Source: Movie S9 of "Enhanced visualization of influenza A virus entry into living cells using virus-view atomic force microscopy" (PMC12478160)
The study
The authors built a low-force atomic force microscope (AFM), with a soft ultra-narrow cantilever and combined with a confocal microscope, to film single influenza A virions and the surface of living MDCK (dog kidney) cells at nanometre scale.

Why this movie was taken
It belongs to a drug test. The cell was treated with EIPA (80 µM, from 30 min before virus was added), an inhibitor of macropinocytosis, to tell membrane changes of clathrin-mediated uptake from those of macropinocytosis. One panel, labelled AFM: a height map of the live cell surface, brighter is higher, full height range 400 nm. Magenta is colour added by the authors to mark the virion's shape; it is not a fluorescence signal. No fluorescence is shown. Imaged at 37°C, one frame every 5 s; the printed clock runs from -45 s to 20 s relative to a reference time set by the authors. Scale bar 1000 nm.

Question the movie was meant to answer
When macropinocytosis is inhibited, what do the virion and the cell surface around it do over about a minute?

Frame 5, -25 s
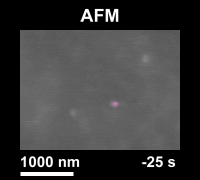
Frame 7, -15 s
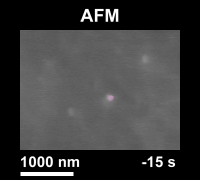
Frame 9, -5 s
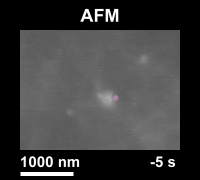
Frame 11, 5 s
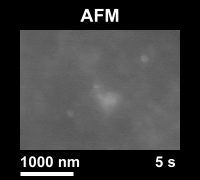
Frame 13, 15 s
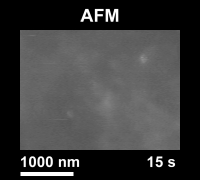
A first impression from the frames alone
The swelling goes from pushing the virion to covering it within one frame, with no pit seen first. Seen: at -5 s the virion is a separate, exposed particle at about its resting height, beside the swelling. At 0 s a rounded lobe occupies its place and reaches about 50 nm past it. The edge therefore gains roughly 100 nm or more in at most 5 s, faster than the roughly 60-70 nm per frame it had been moving the virion. Known: in classical clathrin uptake the cargo sinks into a pit before closure, although actin-driven caps over pits are described. Inference: the membrane may climb over a particle that has not sunk, as in a tiny phagocytic cup, which would be a hybrid route still active under EIPA. Alternatively, the virion is still there, unmarked, and forms the outer lobe, so the fast advance is only apparent.

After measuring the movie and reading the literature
Membrane bulge covers flu virus in one frame
In one filmed event, a bulge of cell membrane that had been growing beside a flu virus covers it between two frames 5 seconds apart while the virus still stands above the surface; the paper shows this same event, with clathrin, as its example of uptake under the drug.

The event is real, a single case under EIPA, and the paper already presents it.

At -5 s a particle about 97 nm across stands at the right edge of a swelling. At 0 s a lobe about 120 nm high lies over that place. Drift between the frames is 0.1-0.3 pixel. No pit is seen, but a tip scanning from above could not see one beneath a virion.

A sudden change of speed is not established. Along the virion's rows the outer edge moved 55-86 nm in that step. On rows below the virion, where only membrane is measured, the edge moved 79-150 nm in the previous step and 77-102 nm in this one. Against this, rows above the virion did speed up, and volume gained most in the last step (7.5 to 12.4 million cubic nm). The bulge was already widening and reached past the virion.

The virion was probably still proud. Its estimated height at -5 s (63-82 nm, blurred by the added colour) is not below its resting level, although it fell over the last three frames, and the unpainted panel in Fig. S14B looks dimmer at -5 s. I cannot call this 'no sinking'. A shallow ridge near its last position survives at 0 and +5 s, so a draped virion within the lobe is not excluded.

The missing channels bear most on the interpretation. Fig. S14B is this same event: virus fluorescence stays at the bulge and clathrin, patchy and partly offset, overlaps it. That excludes loss into the medium and argues against a clathrin-free, phagocytic-cup route. Exposed at -5 s and covered at 0 s holds in 4 of 4 events examined: this one and three without EIPA. S6 and S7 are counted as one. A virus-free pit is also covered in one frame. The paper reports mean closure about 59 nm above baseline and unchanged bulge volume in seven EIPA events. Earlier AFM work found one-sided capping of virus-free pits, closing in as little as 3 s.

One difference remains: in Movie S7 the bulge rises without its front advancing, whereas here it sweeps over. One event of each kind cannot show that this matters.

Seen: cover, clathrin overlap, growing bulge. Untested here: actin as cause, a coated pit beneath, the moment of scission. The reader's picture of membrane climbing over an exposed particle is right in outline, but it is the paper's clathrin result and not evidence of a hybrid route.

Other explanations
1. Clathrin-independent hybrid route like a tiny phagocytic cup (about 4%). For: membrane rises over a proud particle, no pit seen, clathrin partly offset. Against: clathrin overlaps the virus at closure; same course in 3 of 3 no-EIPA events; proud closure is the reported mean.
2. Virion still present and unmarked in the lobe at 0 s, closing later (about 10%; could share the same clathrin machinery). For: shoulder near its last place at 0 and +5 s; fluorescence persists. Against: the shoulder is a long shallow ridge, and no virion-sized part was isolated. AFM cannot time scission.
3. Virion swept off by the tip or lost to the medium (under 1%): its fluorescence stays at the bulge.
4. Drift, display scaling or scan artefact (under 1%): reference particle still, panel mean 100.3 then 99.9, lobe lasts several frames.

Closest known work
Nearest: PMC12478160 (source, opened), same event, same explanation. Left as new: only this event's edge speed and virion height, neither strong.
PMC5953504 (opened): COS-7 HS-AFM. Capping swellings cover clathrin pits in 54.9% of 113; some close within one frame (<10 s), as fast as 3 s; actin-dependent. Differs: no virus, pit visible first, swellings 38 nm high.
PMC10393992 (opened): one-sided closing in about 70% of events, needing CIP4, N-WASP, Arp2/3. Same geometry, no virus.
PMC2667253, PMC2947997 (abstracts only): vesicular stomatitis virus in partly coated, actin-dependent clathrin carriers. No topography.
PMC9217951 (abstract only): asymmetric branched actin at clathrin sites.

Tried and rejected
General sudden acceleration: not shown. Rows below the virion were as fast or faster a frame earlier, but rows above sped up and volume gain was largest in the last step.
Best shift of frame 9 onto 10 (1.5 px) leaves a ring-like excess around the virion's place; the paint makes its centre unreliable.
Multi-lobe fit for a virion-sized bump: inconclusive. The added lobe became the main bulge at 0 s and went negative at +5 s. It was not validated on a frame with a visible virion, so it cannot exclude one; the DoG test does find the visible virion at -10 and -5 s.
Virion height from painted pixels: bounds only.
Control in Movie S7: volume 8.3 to 10.7 x10^6 nm3 from -5 to 0 s, front on virion side unmoved (not drift-corrected, 21.7 nm/px). The volume rise repeats; the edge sweep does not. Movie S6 is a 3D view and was compared by eye only.

